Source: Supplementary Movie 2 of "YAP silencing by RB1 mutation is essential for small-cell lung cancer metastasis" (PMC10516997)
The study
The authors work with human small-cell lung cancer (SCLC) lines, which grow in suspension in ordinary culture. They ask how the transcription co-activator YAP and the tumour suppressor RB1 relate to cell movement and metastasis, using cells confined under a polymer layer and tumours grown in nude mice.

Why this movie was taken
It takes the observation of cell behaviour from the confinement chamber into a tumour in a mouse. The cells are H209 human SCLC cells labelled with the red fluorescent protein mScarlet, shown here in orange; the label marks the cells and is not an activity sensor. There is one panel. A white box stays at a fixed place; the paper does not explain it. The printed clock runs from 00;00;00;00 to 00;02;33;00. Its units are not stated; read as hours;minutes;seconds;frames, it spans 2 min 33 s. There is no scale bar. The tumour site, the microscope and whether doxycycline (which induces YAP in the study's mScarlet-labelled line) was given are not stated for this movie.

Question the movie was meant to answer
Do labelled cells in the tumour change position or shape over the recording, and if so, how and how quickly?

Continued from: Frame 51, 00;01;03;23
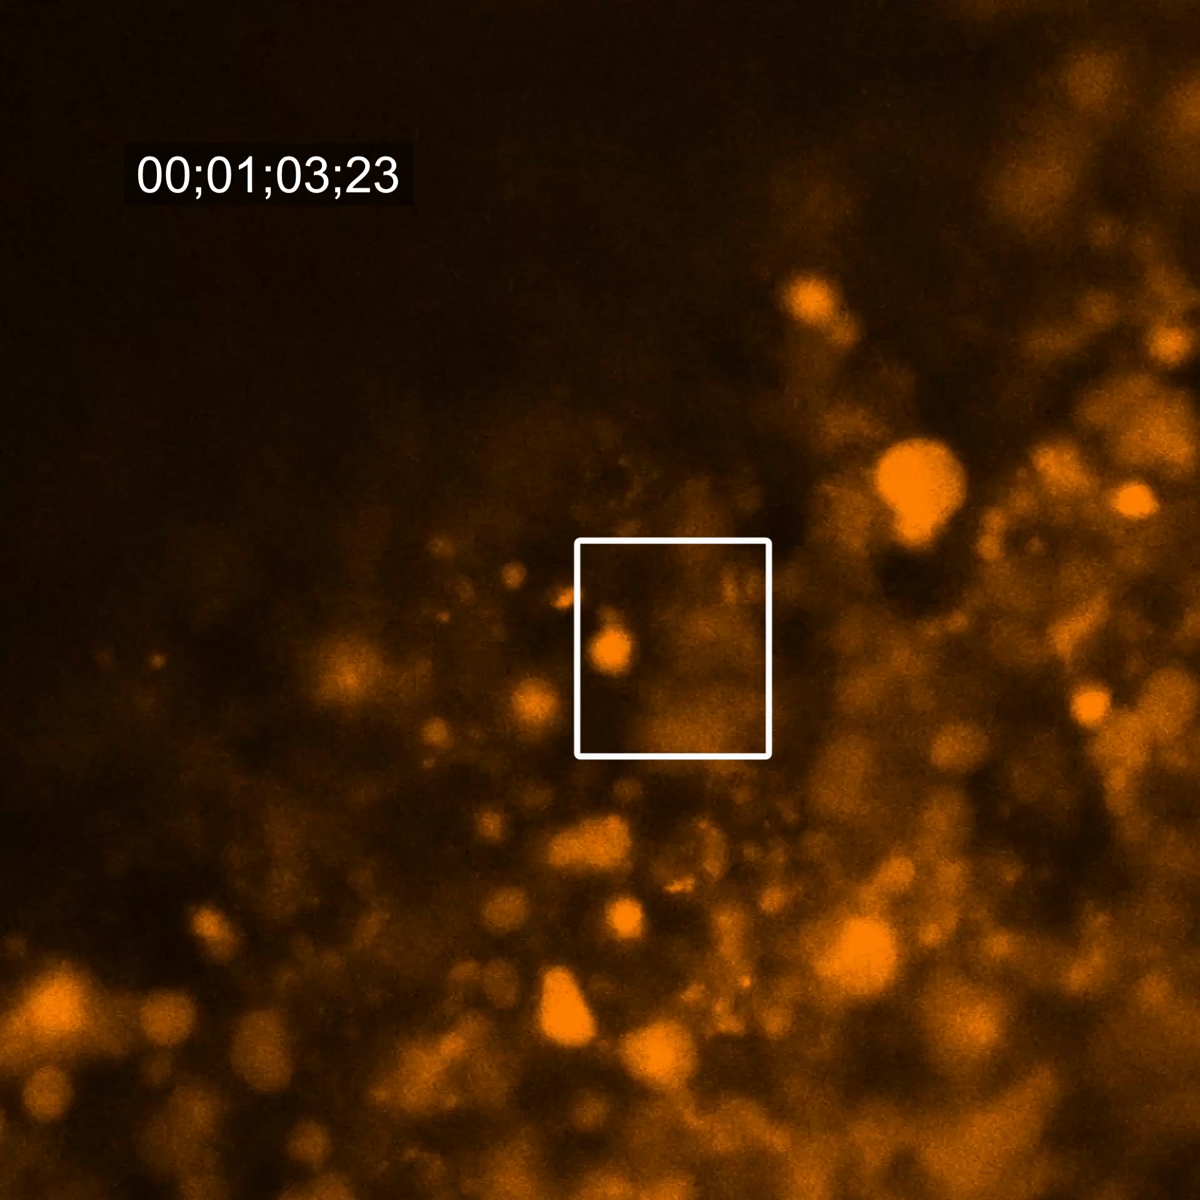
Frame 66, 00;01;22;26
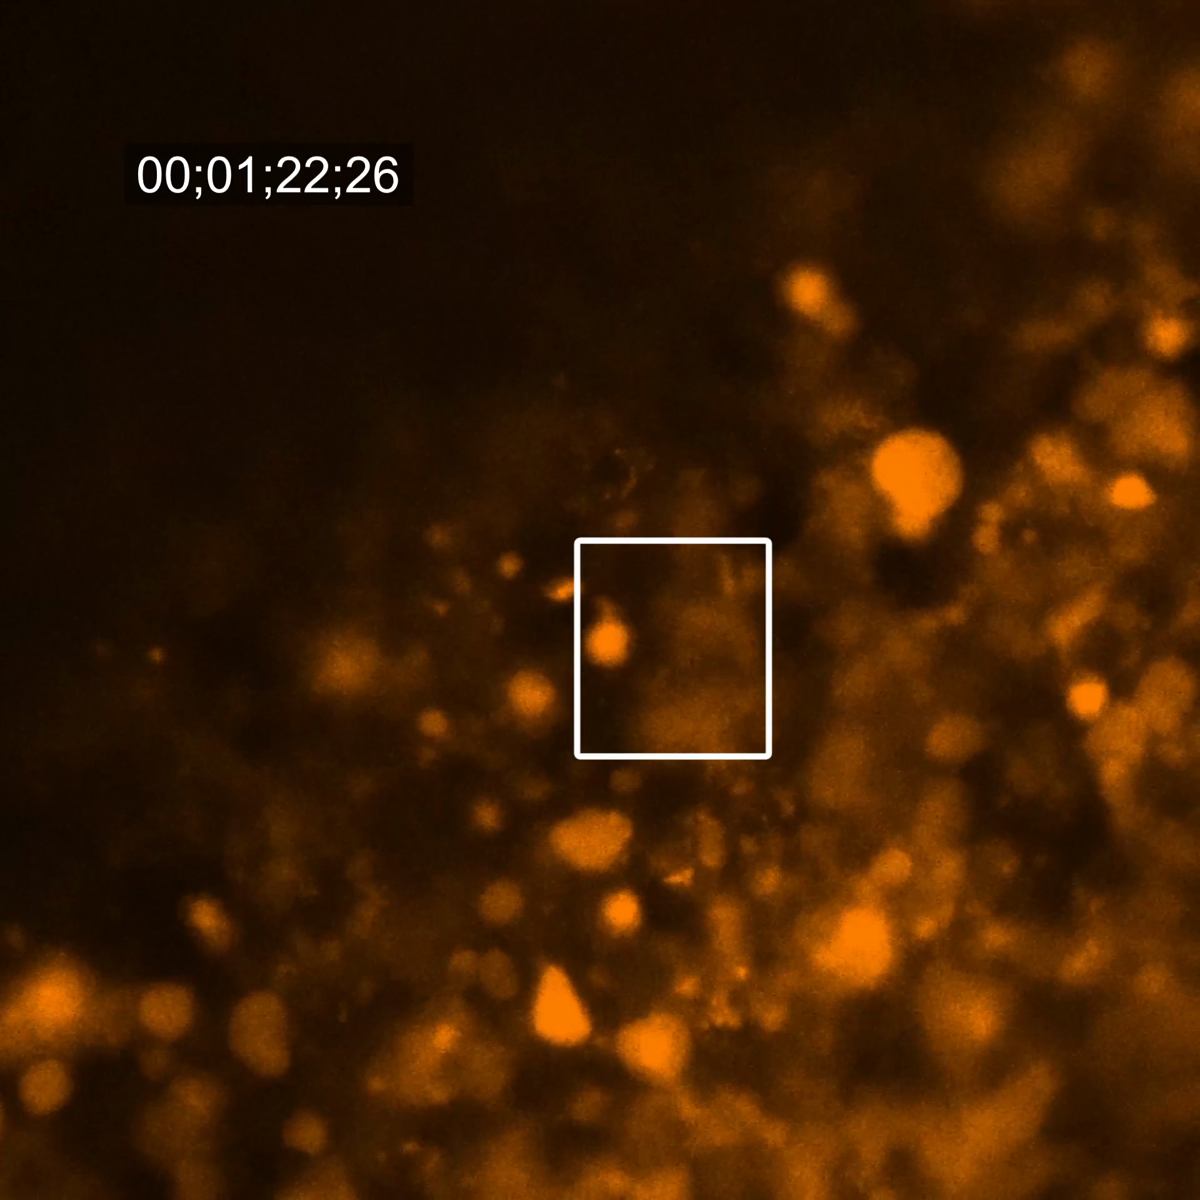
The elongated cell just below the boxed area squeezes one end and then refills it, the fastest reshaping seen so far. For about six seconds its narrow end thins by roughly a quarter while the cell's centre shifts toward the blunt end. Between about 1:11 and 1:15 that end swells back into a full oval, which then holds. Local cortical contraction followed by returning cytoplasm could do this, as could a brief push from unlabelled neighbours. The compact round cell beside it keeps its size and the elongated cell its brightness, so a shift of focus across the tissue is an unlikely cause.

The formerly two-lobed cell deeper in the mass tapers steadily instead, with no jump at that moment, so the two changes need no common cause. Its body stays nearly still along the direction in which cells around it drift by about a tenth of its length. It could be anchored or starting to move against the drift.

The boxed cell still travels with the tissue. Its cap and the large cell's lobe persist without advancing.

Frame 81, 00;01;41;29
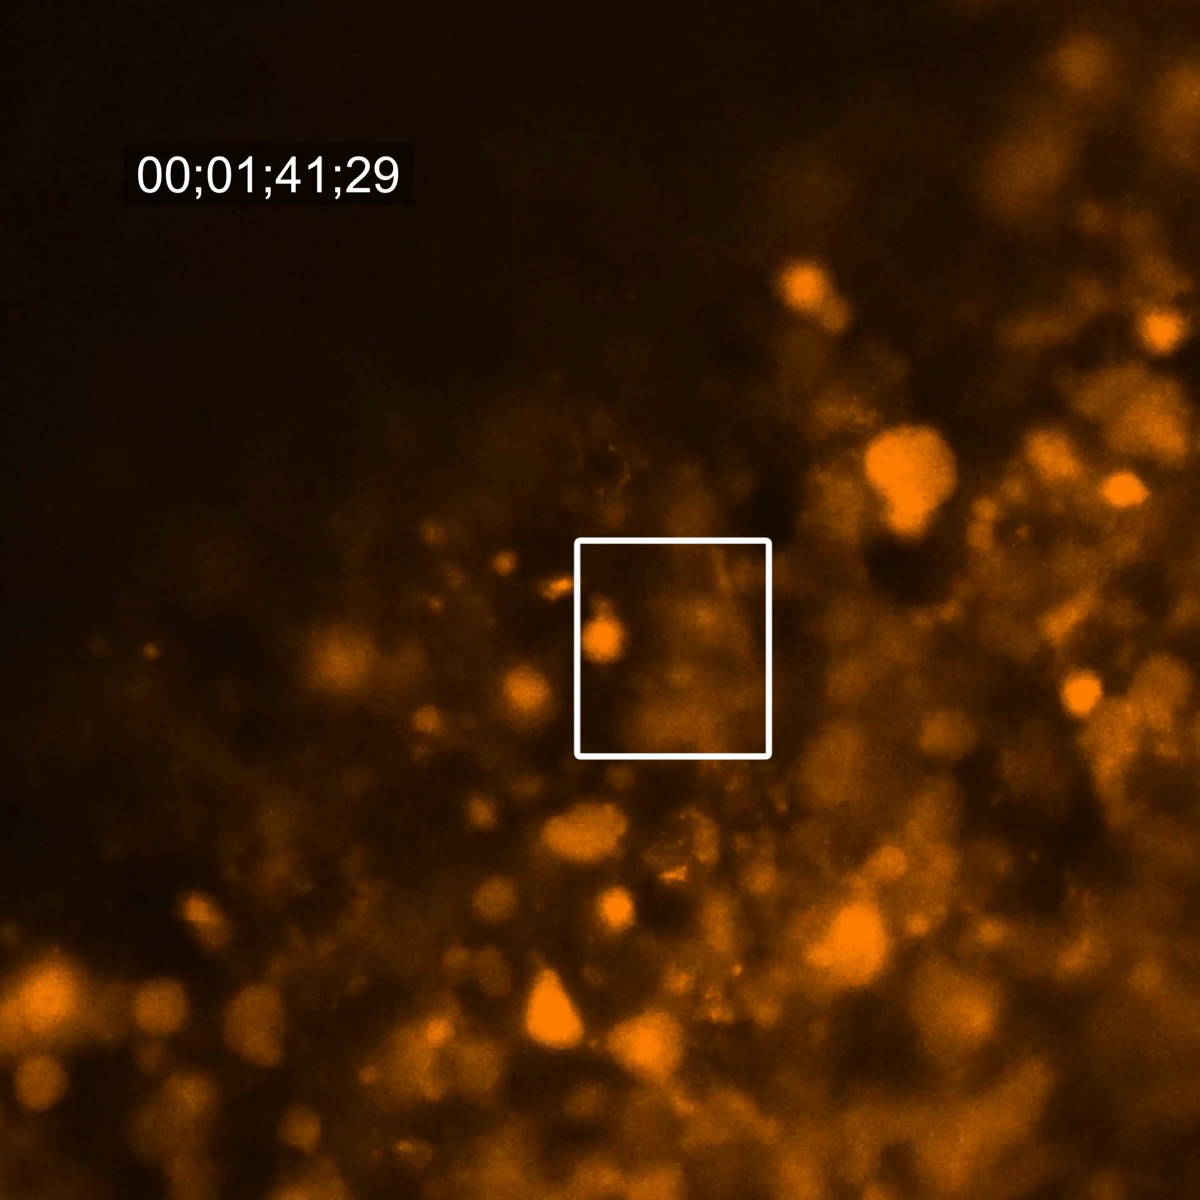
The tapered cell deep in the mass begins to part company with its surroundings. Over this interval its body edges a little against the residual drift of the cells around it, broad end first, and a faint, thin tail appears at its pointed end, clearest in the last ten seconds or so. A rear being pulled in and leaving a narrow tail could produce this, as in some amoeboid cells; a separate process coming into focus there could look the same.

Most other labelled cells are still carried together. The boxed cell's cap and the large cell's lobe persist without drawing their cells forward. Lack of turnover alone does not exclude active blebs: in other cells retraction can take one to two minutes (PMC4632591), and some migrate with one stable bleb (PMC4328143).

In the dim space beside the boxed cell, two small, faint bodies appear within the last two to three seconds. They could be blebs or the edges of a deeper cell, but they were not seen travelling from the boxed cell. Granular fragments below the box sharpen too, so tissue moving through focus is the likelier cause.

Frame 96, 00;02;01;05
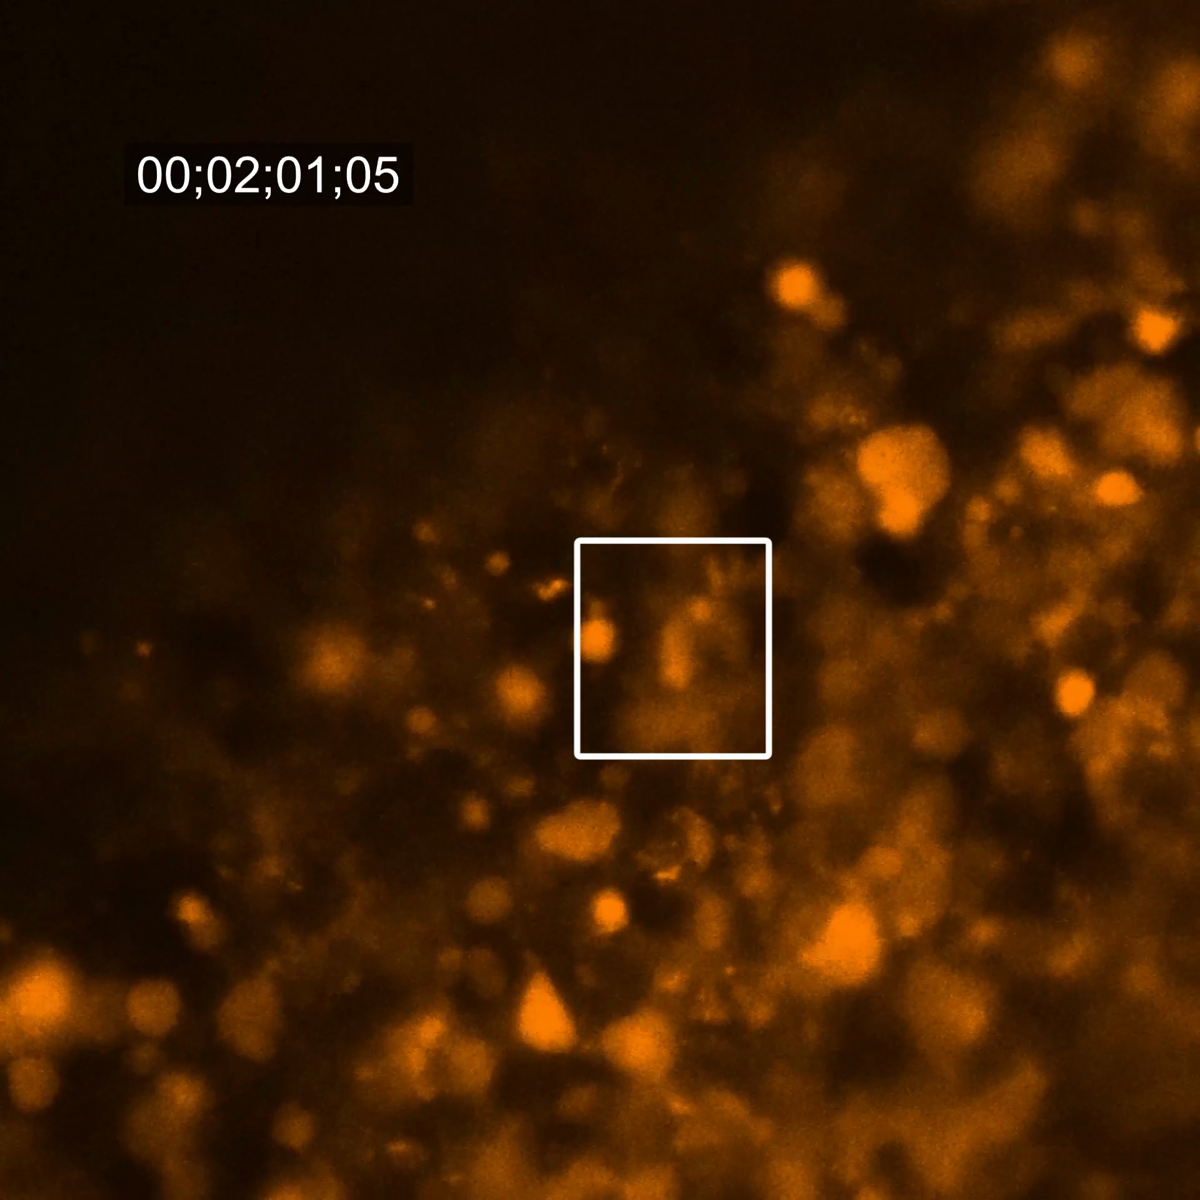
A labelled cell in the dim space inside the box now appears to reshape or move on its own, the strongest sign so far of local activity there. The lower of the two faint bodies brightens into a compact spot over about six seconds. It lengthens toward the upper body mainly between 1:48 and 1:55, then more slowly, while its lower end stays nearly in place. Cytoplasm driven into a bleb-like extension by cortical contraction could do this, as could a deeper cell squeezing up into the imaged plane.

The tissue is probably still sliding slowly through focus, since the large lobed cell's body and a round cell deep in the mass start to dim. That change is much slower than the boxed cell's appearance, but a small or tilted cell entering the plane could still brighten and lengthen quickly. The tapered cell's tail is now clearer, reaching about a quarter of the cell's length from its pointed end. The compact cell with the cap and the large cell drift passively. Whether the elongated body's lower end follows its upper end would separate migration from shape change.

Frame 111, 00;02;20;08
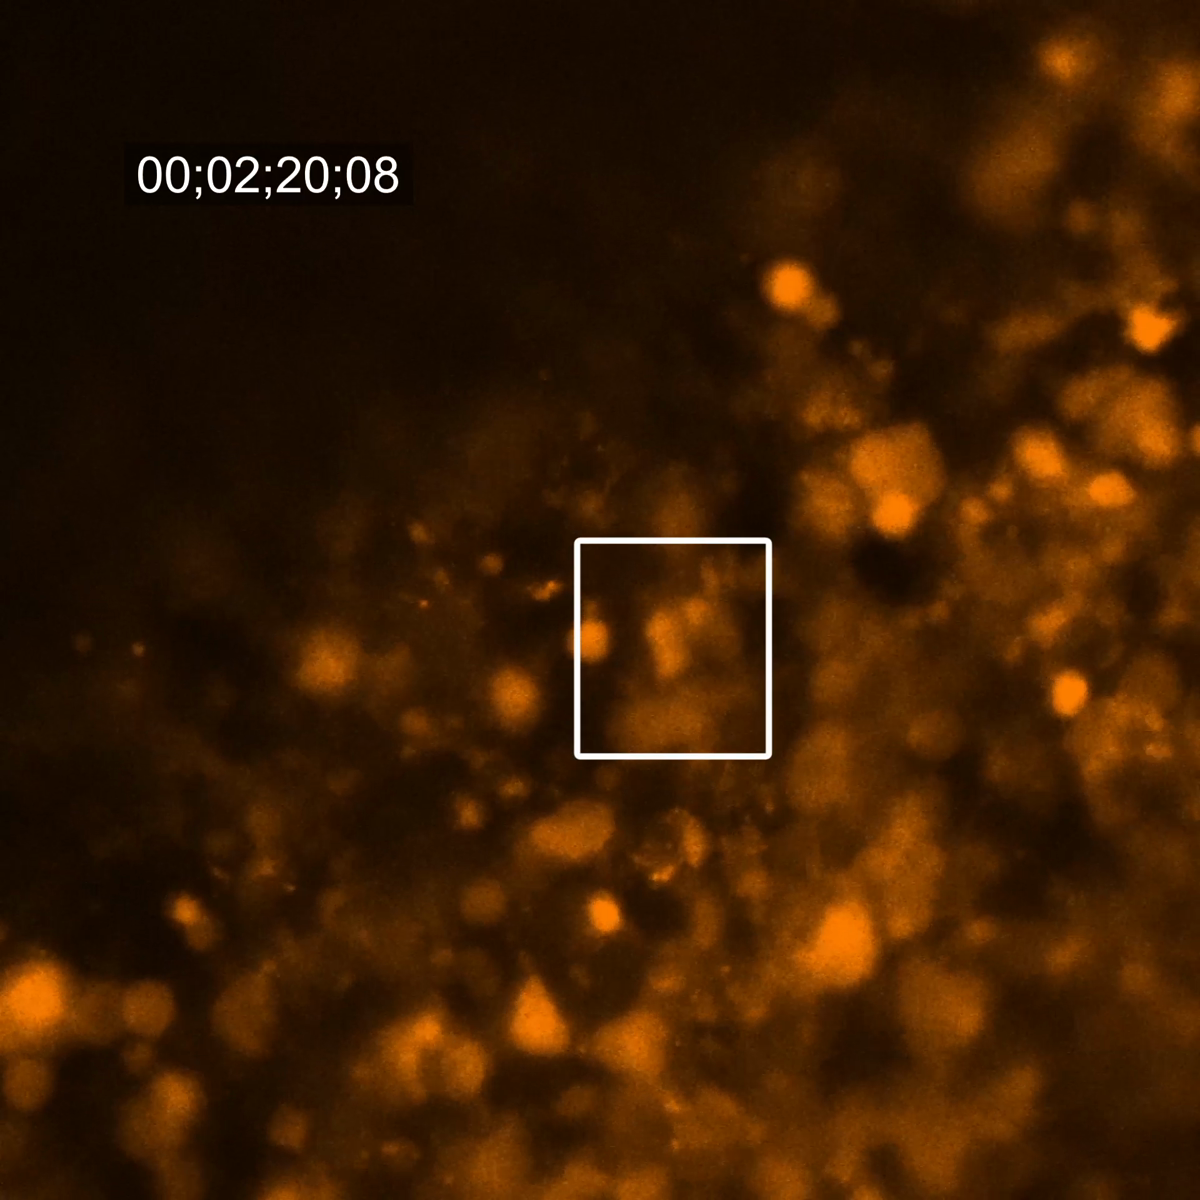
The elongated cell inside the box now seems to shift its whole body, not just stretch: its lower end follows the upper end. Neighbours on all sides drift sideways together with almost no movement along this cell's long axis, yet both its ends advance gradually along that axis by roughly a sixth of its length. The leading end also broadens and tilts away from the neighbouring small body. Cytoplasm flowing forward as the rear cortex contracts would do this, as in amoeboid movement of other confined cells. The step is small, though, and a tilted cell sliding through the focal plane could look similar.

The large cell's main body dims gradually while its lobe keeps the same brightness and becomes a distinct, rounder knob. A round cell deep in the mass dims alongside it, so the large cell is probably leaving the focal plane rather than emptying into a bleb. The knob is then a part of the cell at another depth or a separate small cell overlapping it. The compact cell with the cap is still carried passively and now crosses the box's edge.

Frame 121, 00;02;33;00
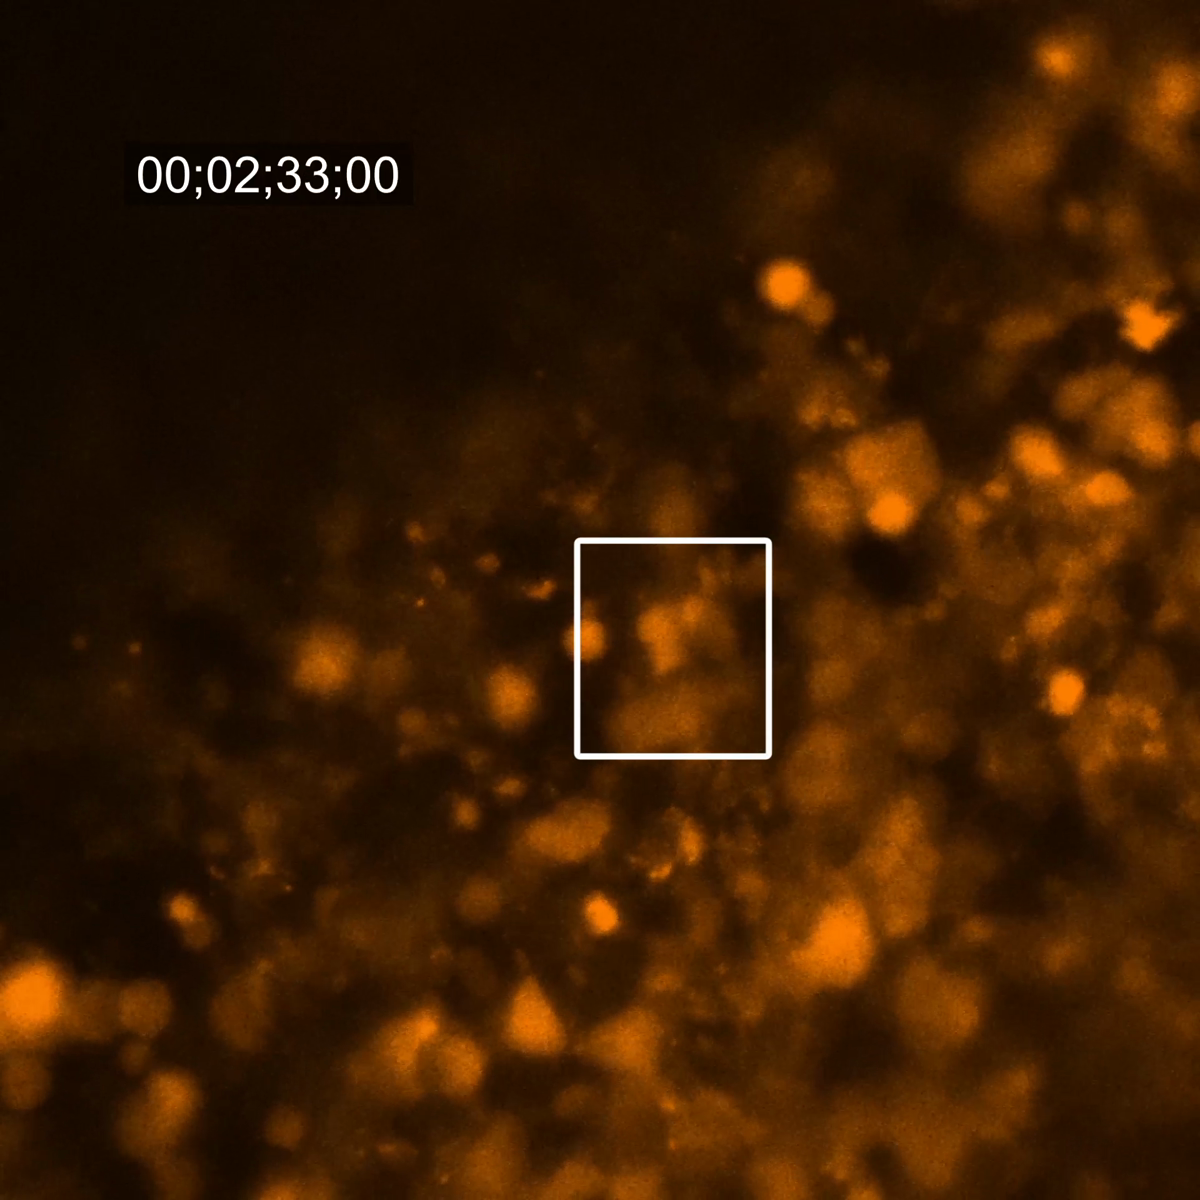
The elongated cell inside the box now redistributes its volume toward its leading end while creeping slightly farther, by less than a tenth of its length. That end gradually broadens into a blunt head beside the small neighbouring body, while the trailing end narrows and draws up, leaving a top-heavy wedge. Cytoplasm pressed forward by a contracting rear cortex would fit, as in confined amoeboid cells elsewhere, but mScarlet cannot show cortical contraction, and a tilted cell or the neighbour overlapping it could look similar. The advance therefore remains a short step, not established migration.

The compact cell with the cap, the large lobed cell and the distant specks still share the same small sideways drift, and the large cell's body keeps dimming as it leaves focus. Over the whole recording, then, most labelled cells are carried passively and a few change outline within seconds. Two offer plausible local movement: this boxed cell, and the tapered cell deep in the mass, which has slipped against its neighbours and still shows its thin tail. With doxycycline status unknown, this movie alone cannot tie that behaviour to YAP.

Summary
H209 cells adhere weakly, so movement within a tumour would probably depend on cortical contraction, blebs and the grip of surrounding tissue. Here, mScarlet shows cell outlines but neither the forces nor the unlabelled host tissue. From 0:00 to 2:33 the tumour mostly carries its cells together. The drift slows steadily from the start, to about an eighth of its first speed, and turns sideways after about 1:22. Along the main drift direction, cells deep in the mass travel only about two-thirds as far as those by the dark region, so the tissue deforms as it settles or relaxes. Within this drift, a few outlines change. The compact cell gains a cap by 0:19, and the large cell a lobe by 0:32, but neither advances behind its protrusion. The elongated cell below the box squeezes one end and refills it between about 1:04 and 1:15. A notched cell deep in the mass tapers into a teardrop, slips against its neighbours and shows a thin tail by 1:42. In the box, a new cell appears near 1:42, lengthens mainly between 1:48 and 1:55, shifts along its axis by 2:20, and ends blunt-headed at 2:33. Cytoplasm pushed forward by cortical contraction could explain this, but so could a tilted cell moving through focus.

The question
The movie answers partly. Labelled cells do change position, but mostly through shared drift, as the frames at 0:00, 0:32, 1:04 and 2:33 show. Several cells change apparent shape over seconds to tens of seconds. Two are candidates for active movement. Between 2:01 and 2:20 both ends of the elongated boxed cell advanced by about a sixth of its length while its neighbours barely moved along that axis. The teardrop cell slipped by over a fifth of its length against the cells around it between 1:04 and 2:01. These are short steps, not sustained migration. Several cells dim late on while others sharpen, so the tissue is probably also sliding slowly through the single focal plane, which cannot exclude cells rising or tilting into view. Rates also depend on the clock being real time. It resembles a video-editing timecode, though the study's chamber movie of H209 cells ends at almost exactly ten minutes on such a clock, which fits real time. YAP's role cannot be judged.

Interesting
First, the notched cell that becomes a teardrop lags its neighbours between 0:32 and 2:01 by about a quarter of its length. Both its ends shift, so reshaping alone does not explain it, and the thin tail stays at the end it moves away from. It might be crawling with a trailing rear, or anchored while the tissue slides past. The lag is fairly clear, its cause is not. Drift-corrected tracking in three-dimensional stacks would test this.

Second, a bright cell at the densely labelled side is nearly round at 1:04 but knobbly, with several lobes, at 2:33. It could be blebbing, dying or overlapped by other cells. The shape change is fairly clear, its cause is not. A membrane or cortical actin reporter, a caspase reporter and myosin inhibition would help separate these.

Third, granular, partly ring-like clusters persist below the box from 0:32 to 2:33. They might be apoptotic debris, or mScarlet-containing material taken up by mouse macrophages. Their persistence is clear, but their identity is a guess. Macrophage labelling, caspase staining and electron microscopy of the same site could identify them.

